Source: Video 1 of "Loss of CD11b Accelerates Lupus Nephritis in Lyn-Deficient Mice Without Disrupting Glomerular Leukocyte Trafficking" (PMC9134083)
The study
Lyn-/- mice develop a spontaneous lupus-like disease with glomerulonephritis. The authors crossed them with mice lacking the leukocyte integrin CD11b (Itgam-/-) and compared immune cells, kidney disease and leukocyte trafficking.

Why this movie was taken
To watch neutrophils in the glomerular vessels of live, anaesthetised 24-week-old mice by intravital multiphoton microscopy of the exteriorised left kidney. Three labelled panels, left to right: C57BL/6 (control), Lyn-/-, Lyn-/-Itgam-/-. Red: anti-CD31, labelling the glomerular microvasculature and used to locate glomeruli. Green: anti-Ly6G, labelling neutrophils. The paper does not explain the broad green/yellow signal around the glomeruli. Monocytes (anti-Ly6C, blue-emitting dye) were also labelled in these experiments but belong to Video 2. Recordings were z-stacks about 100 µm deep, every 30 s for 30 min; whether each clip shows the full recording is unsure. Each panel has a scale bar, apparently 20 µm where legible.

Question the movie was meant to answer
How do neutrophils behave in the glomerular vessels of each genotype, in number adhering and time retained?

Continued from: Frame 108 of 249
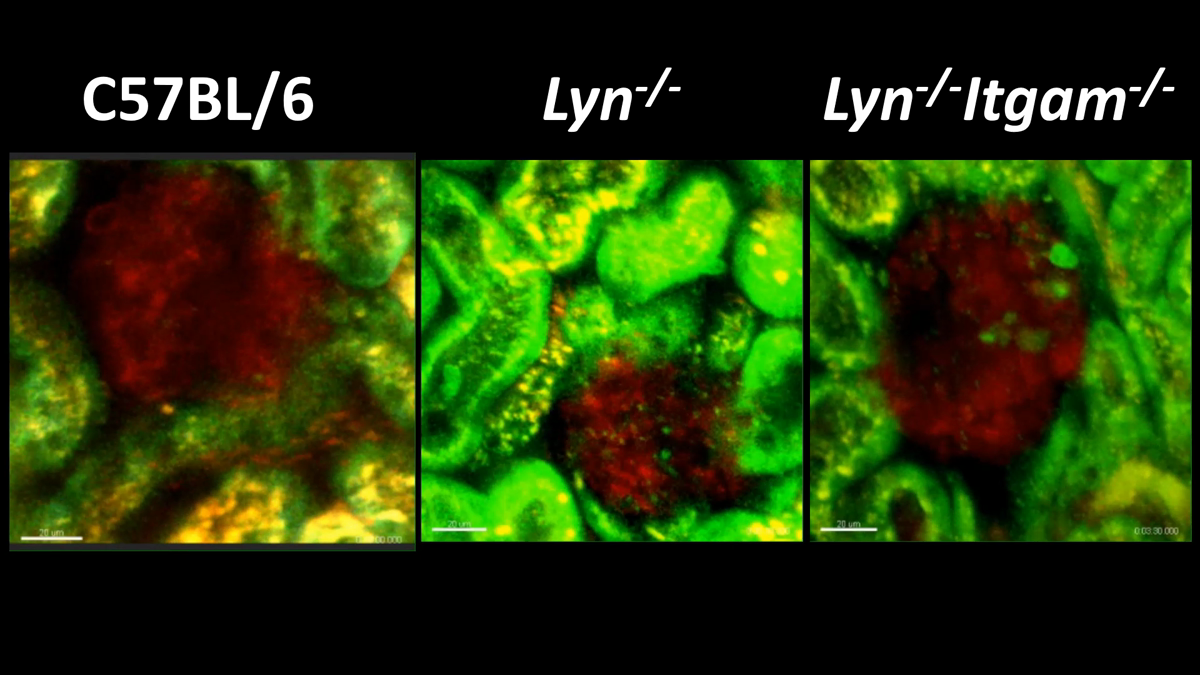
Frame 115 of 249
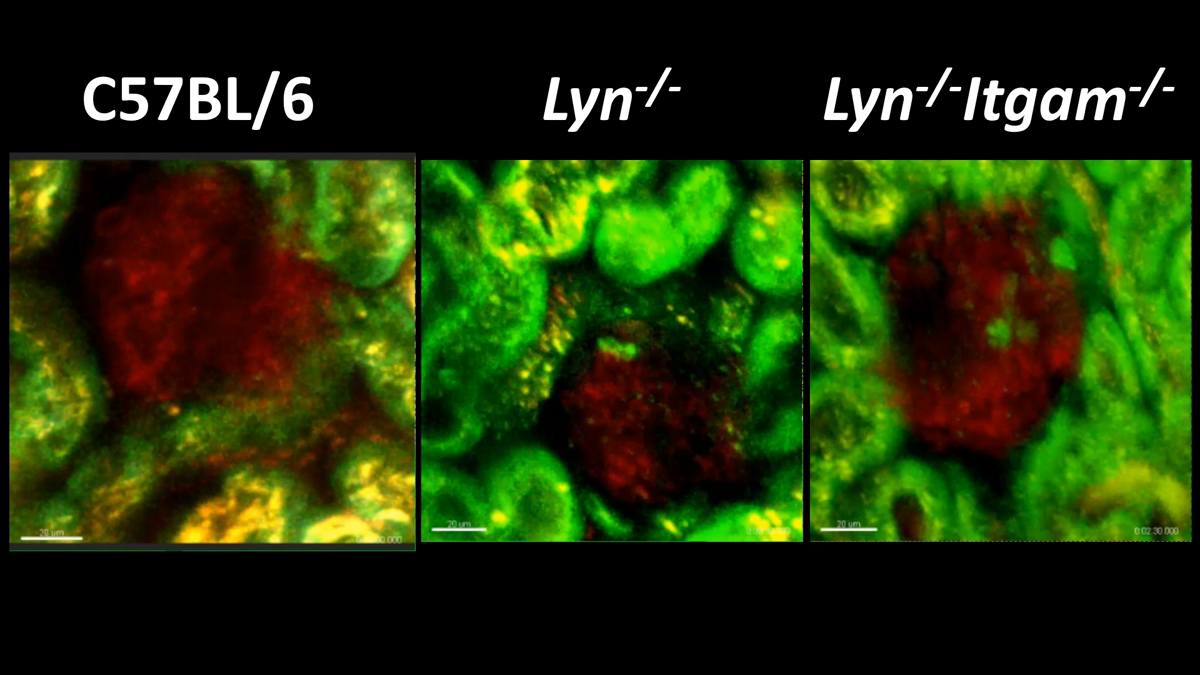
A neutrophil in the Lyn-/- glomerulus is probably crawling along the tuft edge, though not in the order shown. A round Ly6G-bright body about 9 µm wide sits there in one image, and an elongated one nearly 20 µm long lies farther along the same edge in the next. CD31 and tubular signals are clearly dimmer in the second, as expected of a later time point, so the two need not be 30 seconds apart. Together with the rod and the crescent seen earlier, the brightest images place the cell at one end of the edge and the dimmest, stamped 10:00 and 10:30, about 14 µm along it. The positions progress steadily with fading, which fits one cell changing shape and advancing. The small inner bodies fade with the plane, so their loss is not departure.

In Lyn-/-Itgam-/-, with the clock at about 3:00 then 2:30, one marginal cell stays put while a neighbour above it is distinct only at 3:00, suggesting a retained cell beside a briefer visitor, or focus. The central lobes merge into a brighter body with a narrow extension and a paler neighbour, as a deforming cell beside a second one would look. The control tuft shows no distinct neutrophil.

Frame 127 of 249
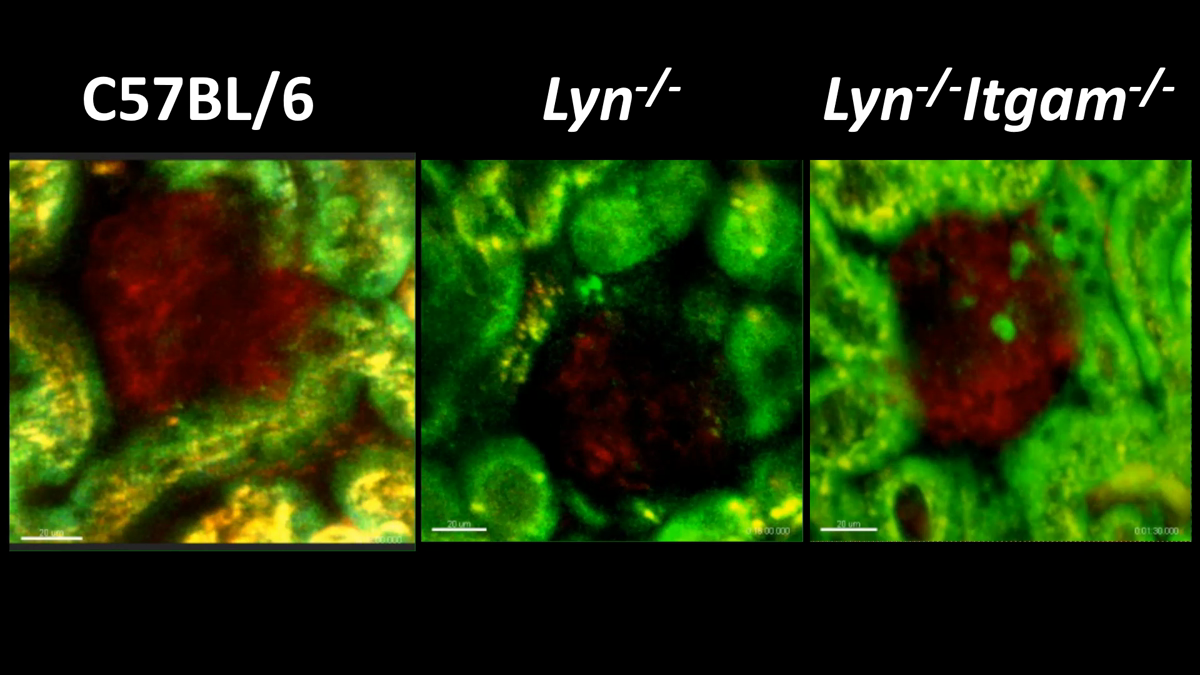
Neutrophils in the Lyn-/-Itgam-/- tuft now separate into one held and one probably crawling. As the clock falls through 2:30, 2:00 and 1:30, the central cell rounds up in place, while the narrow extension beside it resolves into a rod and then a two-lobed body, with the gap between centres growing from roughly 17 to 19 to 25 µm. Up to about 7 µm per 30 seconds suits crawling without Mac-1. My single deforming cell was therefore probably two. If playback is reversed, the second cell is really approaching. A marginal cell persists but changes with focus at 1:30.

In Lyn-/-, the two images shown are stamped about 11:00 and 16:00, so they are five minutes apart. At 11:00 the tuft edge is empty, only 30 seconds after the crescent seen at 10:30 and with the tuft and tubules looking much the same, so that neutrophil probably detached, or crawled out of the plane, in between. At 16:00 a lobed, Ly6G-bright body about 9 µm long lies just outside the CD31-positive tuft, possibly in an arteriole or peritubular vessel; nothing here shows when it came. The control tuft shows no distinct neutrophil.

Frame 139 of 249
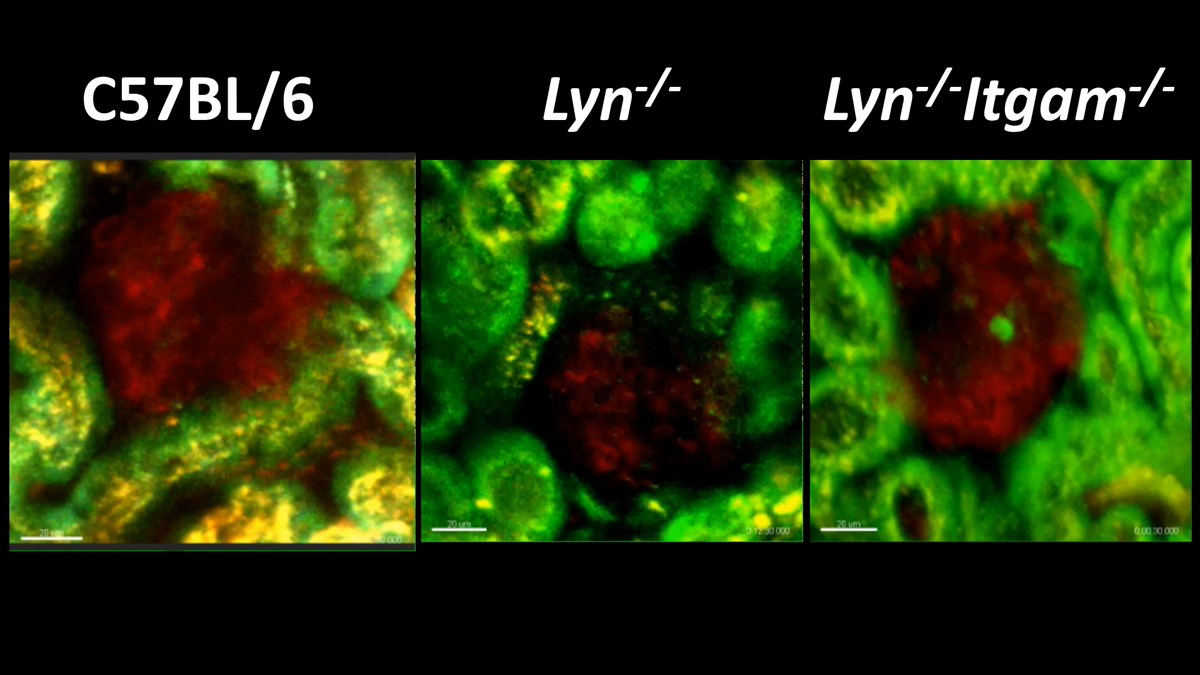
A neutrophil in the Lyn-/-Itgam-/- tuft stays arrested while its mobile neighbour is lost. The central cell keeps its capillary site and nearly its size as the clock falls through 1:30, 1:00 and 0:30, making about two minutes since 2:30. Blood flow would clear a free cell far sooner, so another adhesion molecule or a tight capillary fit probably holds it without Mac-1. The two-lobed neighbour is missing at 1:00, when the tubules change plane, and still missing at 0:30, when the tuft outline is again close to that at 1:30. This favours real traffic over focus loss alone. If playback is reversed, that cell entered after 1:00 and then crawled toward the held one. Marginal cells lose definition with the plane changes.

In Lyn-/-, the images are stamped 15:30 and then 12:30. At 15:30 the body just outside the tuft is compact and only 2 to 3 µm from its lobed form at 16:00, after allowing for tissue shift, so one neutrophil probably changes shape there while moving little. It is absent at 12:30, three minutes earlier, so it reached this place in between rather than leaving as playback suggests. The control tuft still shows no distinct neutrophil.

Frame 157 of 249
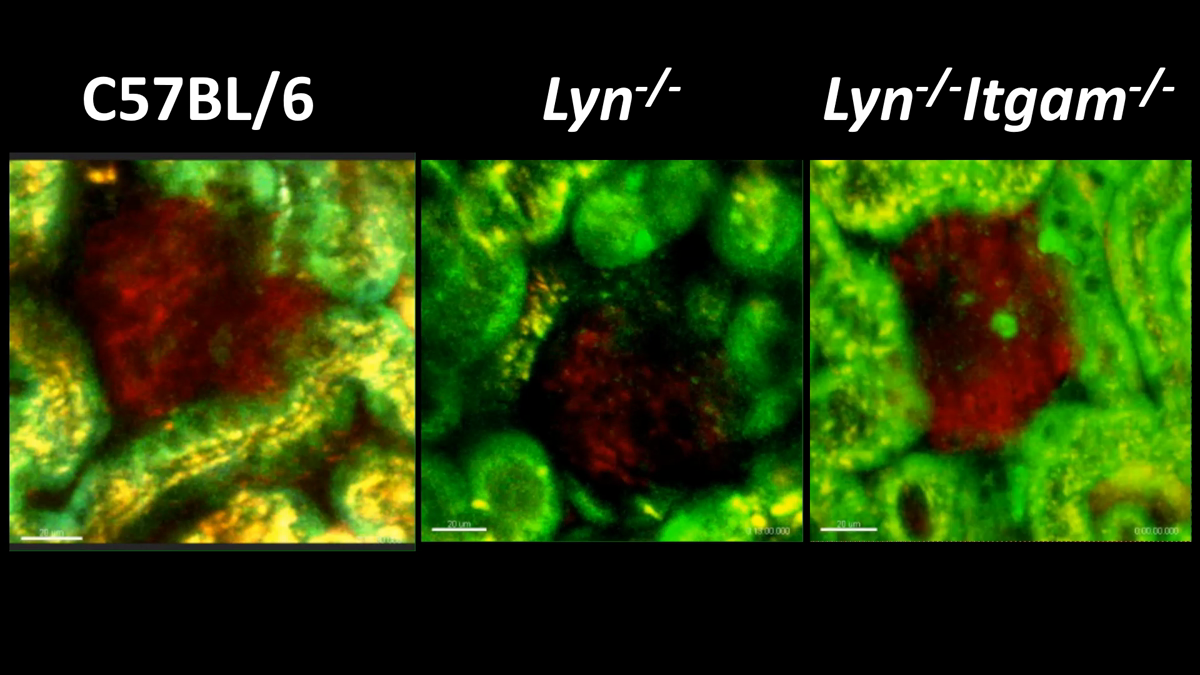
The central Lyn-/-Itgam-/- neutrophil was probably already lodged when recording began: it keeps its site, rounded and about 10 µm wide, as the clock falls from 0:30 to 0:00. Reaching zero while CD31 grows brighter strengthens the reversed-playback reading. Read in clock order, a Ly6G-positive cell holds this site from 0:00 to 2:30, shares it with paler bodies for about a minute, sits compact within a few micrometres from 4:00 to 5:30, shifts about 10 µm around 6:00 to 6:30, and is gone by 8:00. If this is one cell, it stays at least seven and a half minutes without Mac-1. Only the first two and a half and the last three and a half are clear of neighbours. The clip then lingers at 0:00, which adds no residence time.

In the control tuft, a dim oval body about 7 by 14 µm becomes visible among the loops. It could be a neutrophil pausing, but the neighbouring tubules also change plane, so entry is unproven.

In Lyn-/-, the clock jumps through about 13:30, 14:00 and 13:00. Only at 14:00 does a bright wedge-shaped body lie between tuft and tubule; at 13:30 there is at most a faint trace. In real order it is absent, then present, which fits a neutrophil reaching the spot at about 14:00.

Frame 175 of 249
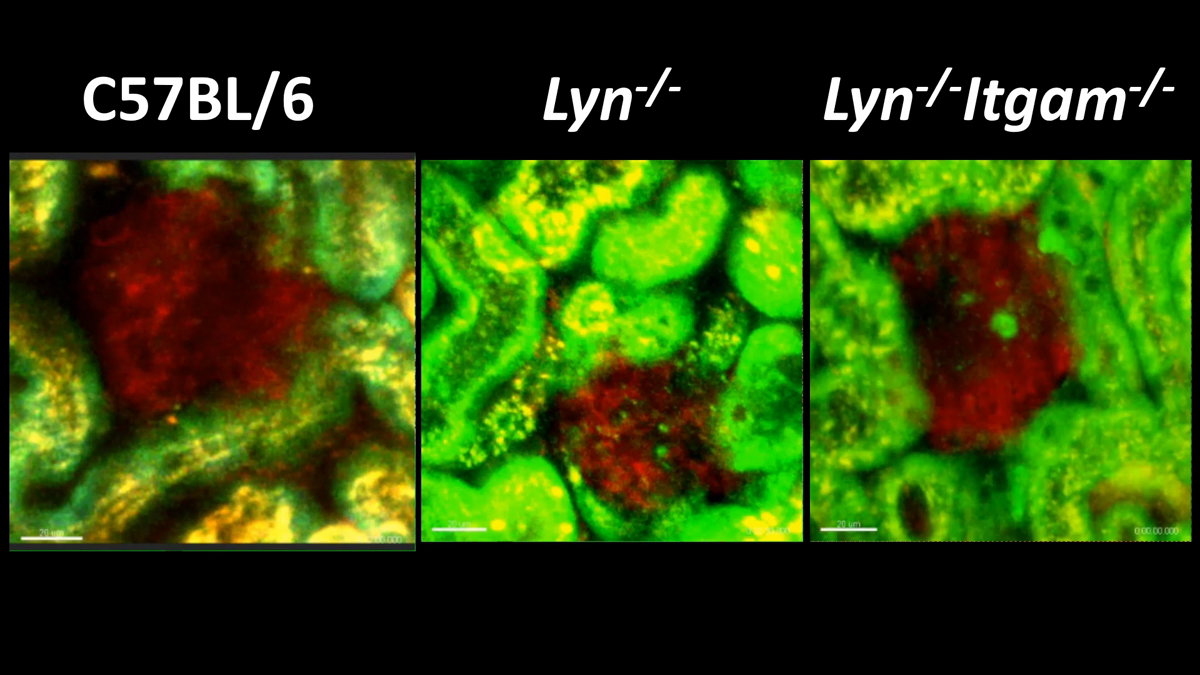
A neutrophil is crawling slowly through a vessel or gap beside the Lyn-/- glomerulus, not through the filtering tuft. The image stamped 14:30 shows an elongated Ly6G-bright body about 14 by 6 µm with a small lobe at one end, only about 3 µm from the wedge-shaped body at 14:00. Put in clock order with the compact and lobed forms at 15:30 and 16:00, one cell moves about 10 µm in two minutes while repeatedly changing shape. I was too quick to put this body down to plane change. A cell working along a peritubular vessel or arteriole would fit. Lying outside the CD31-positive tuft, it says little about glomerular retention. The next image, stamped 12:00, comes from before it arrived, so its absence there is not a departure.

The Lyn-/- panel then shows a far brighter view with small bodies among the loops, resembling the opening. This is another out-of-order early image, not recruitment.

The control's dim oval body is gone at the next recorded step while tubules and loops stay almost unchanged, so it was probably a brief visitor. The Lyn-/-Itgam-/- panel stays at 0:00, adding no evidence.

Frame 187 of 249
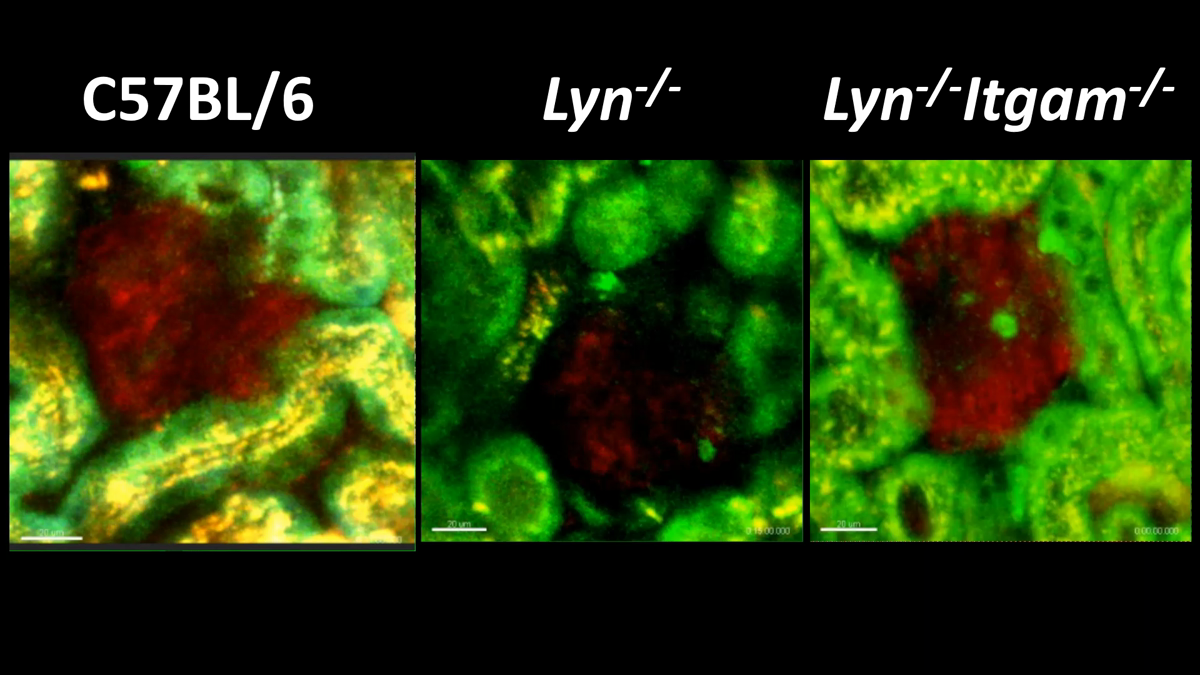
The neutrophil beside the Lyn-/- tuft is still present at about 15:00, and a second Ly6G-positive cell shows at the opposite edge. The image stamped 15:00 shows a compact body, about 7 µm wide, between the tuft's upper edge and a tubule, at a position between those at 14:30 and 15:30. It therefore fits the same crawling cell rather than a new arrival. A smaller irregular body, roughly 5 by 8 µm, lies at the opposite, CD31-poor margin. It is absent from the images stamped 14:30 and 15:30, in which the neighbouring granules look the same, so it is probably a visitor that stays less than a minute.

Before that, the panel shows brighter, earlier images in which small bodies among the loops hold their sites despite a modest tissue shift, which fits adhesion or fixed granules. The jump to the dimmer 15:00 plane hides them, so their loss is not detachment.

The control tubules and loops refocus without revealing a neutrophil, and the Lyn-/-Itgam-/- panel remains at 0:00, adding no residence time.

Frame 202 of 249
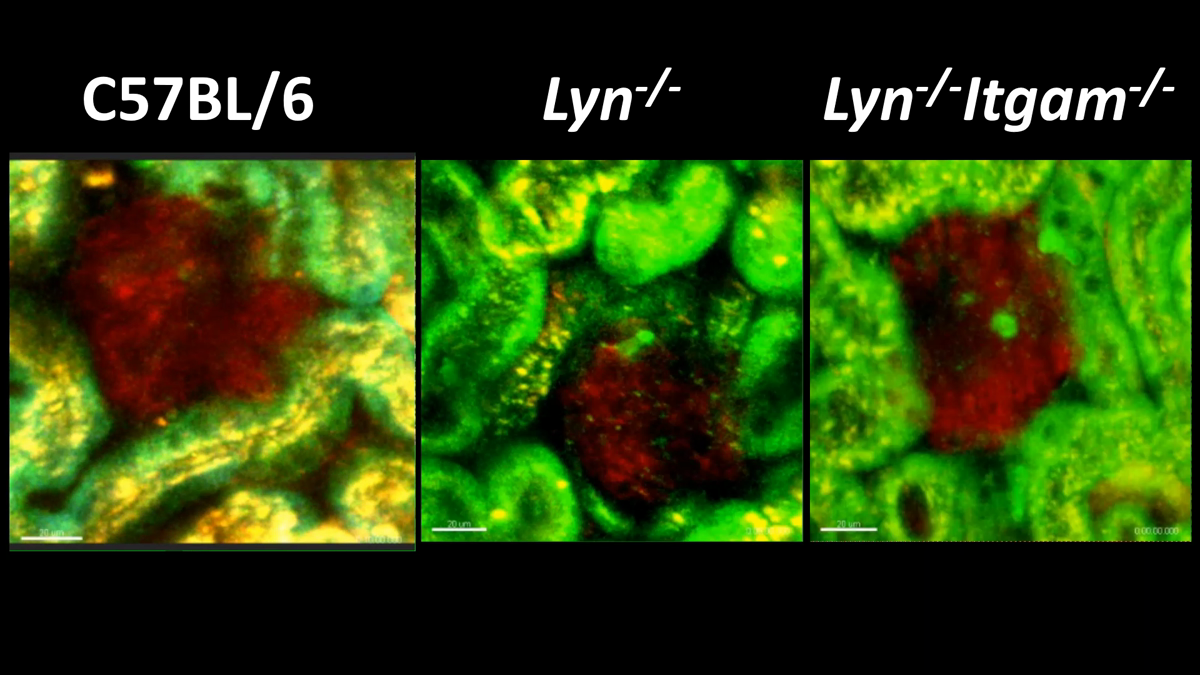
The neutrophil beside the Lyn-/- tuft has moved on along the same path. The image now shown is stamped 16:30, one and a half minutes after the 15:00 image before it. The compact Ly6G-bright body lies about 6 µm farther along the gap after allowing for tissue movement, in line with its positions at 15:30 and 16:00. That makes a slow crawl of roughly 4 µm per minute, in which the cell rounds, spreads and rounds again. The irregular body at the opposite margin is absent, as it was at 15:30.

The next image is much brighter and so probably minutes earlier. It shows an elongated body about 18 µm long, with one bright rounded end, on the CD31-positive upper edge of the tuft. It matches the oblique rod seen before and lies about 14 µm back from the place of the crescent at 10:00. It therefore fits an earlier stage of that edge cell, not entry from the vessel outside. The small bodies among the loops are visible again in this plane.

The control tuft still shows no distinct neutrophil, and Lyn-/-Itgam-/- remains stopped at 0:00.

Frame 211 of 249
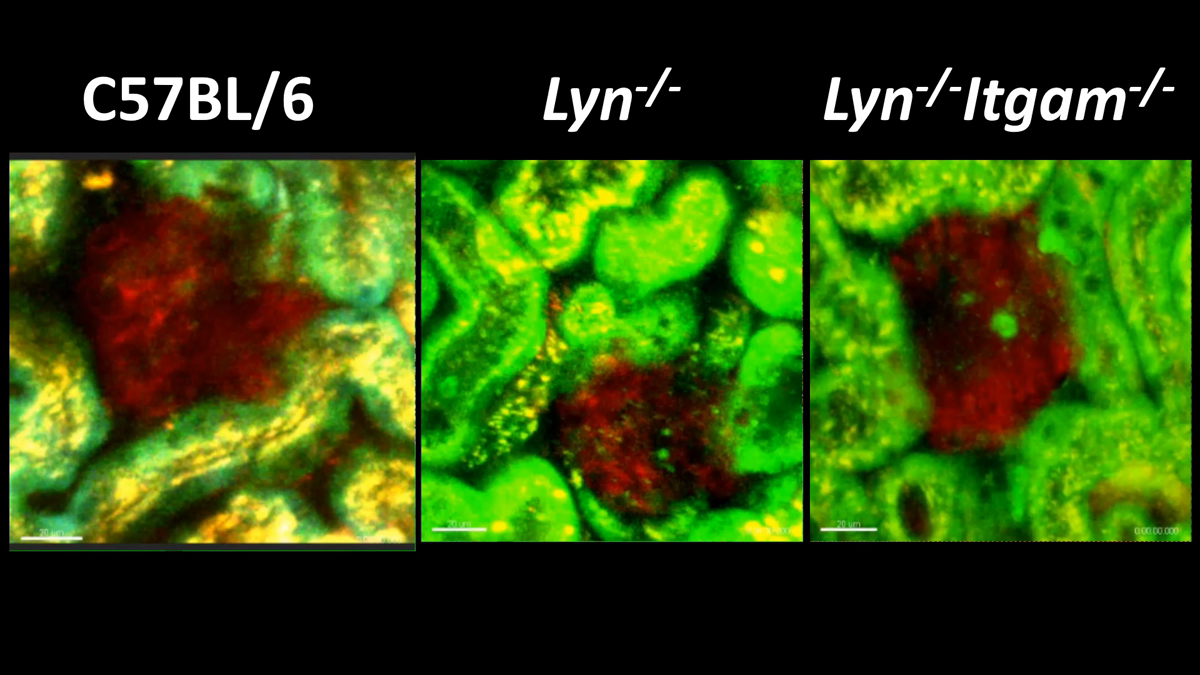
The Lyn-/- glomerulus probably still holds Ly6G-positive bodies, but the loss of the long edge cell here is not a departure from one step to the next. The image without it is stamped 11:30, well after the elongated cell's likely time, and it agrees with the 11:00 image in which the edge was already empty. The cell therefore left its edge capillary, or passed out of the plane, soon after 10:30.

The following image is bright again and early, with granule-filled tubular epithelium in the space just above the tuft, a different depth. That epithelium should not be read as a neutrophil cluster. Two rounded Ly6G-bright bodies, each about 4 µm wide, are distinct among the loops in the same plane, much like those at the opening. Slices of lodged neutrophils or fixed granules would fit better than fresh recruitment.

The control tuft refocuses slightly without showing a distinct neutrophil, and Lyn-/-Itgam-/- remains at 0:00.

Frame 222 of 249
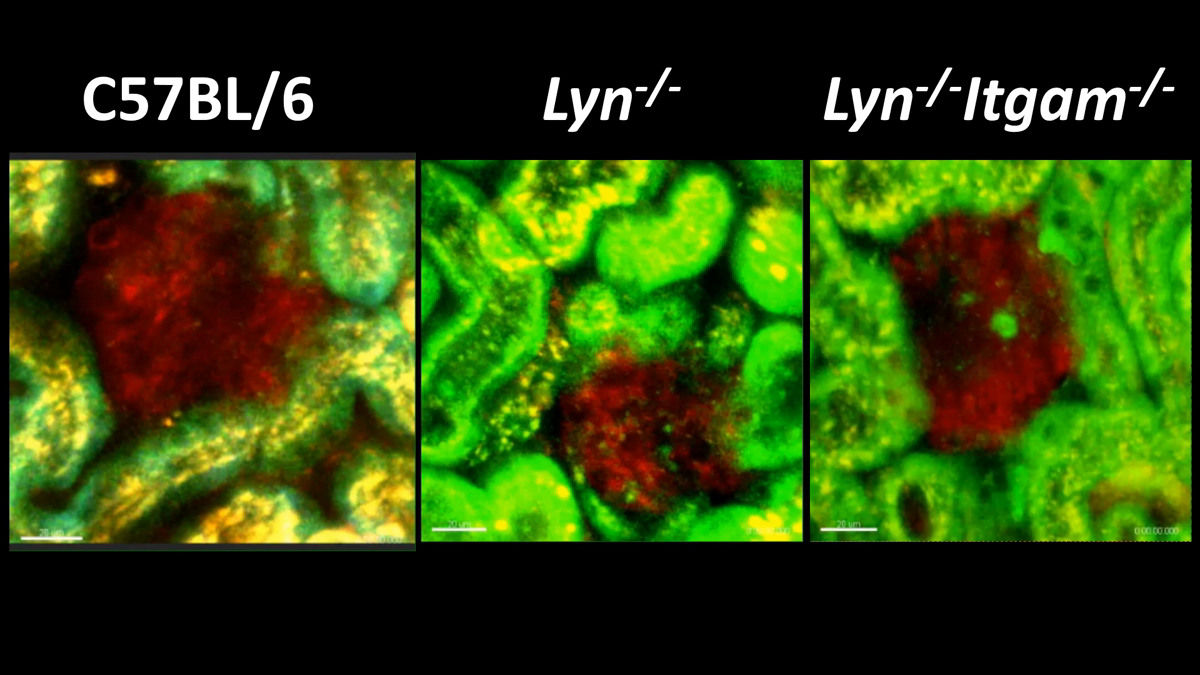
The small Ly6G-bright bodies in the Lyn-/- tuft are probably fixed among the capillary loops: the two seen before lie within about 2 µm of the same sites in another early image, with the tubules alongside barely displaced. Flow would clear a free cell, so adhesion, perhaps through Mac-1 or LFA-1, or lodging in a narrow capillary would fit. Each is only about 4 µm wide, so fixed granules remain possible. A somewhat larger, irregular body near the tuft's lower margin lies where a similar one was seen earlier in the clip. It signals in both channels, more like an autofluorescent deposit or granule than a neutrophil, and its recurrence argues against a new arrival.

The control tuft broadens as its tubules pull back and refocus, and a ring-like CD31 profile, probably a capillary in cross-section, becomes clearer at its edge. Even with more of the loops in view, no distinct neutrophil is present. The Lyn-/-Itgam-/- panel remains at 0:00.

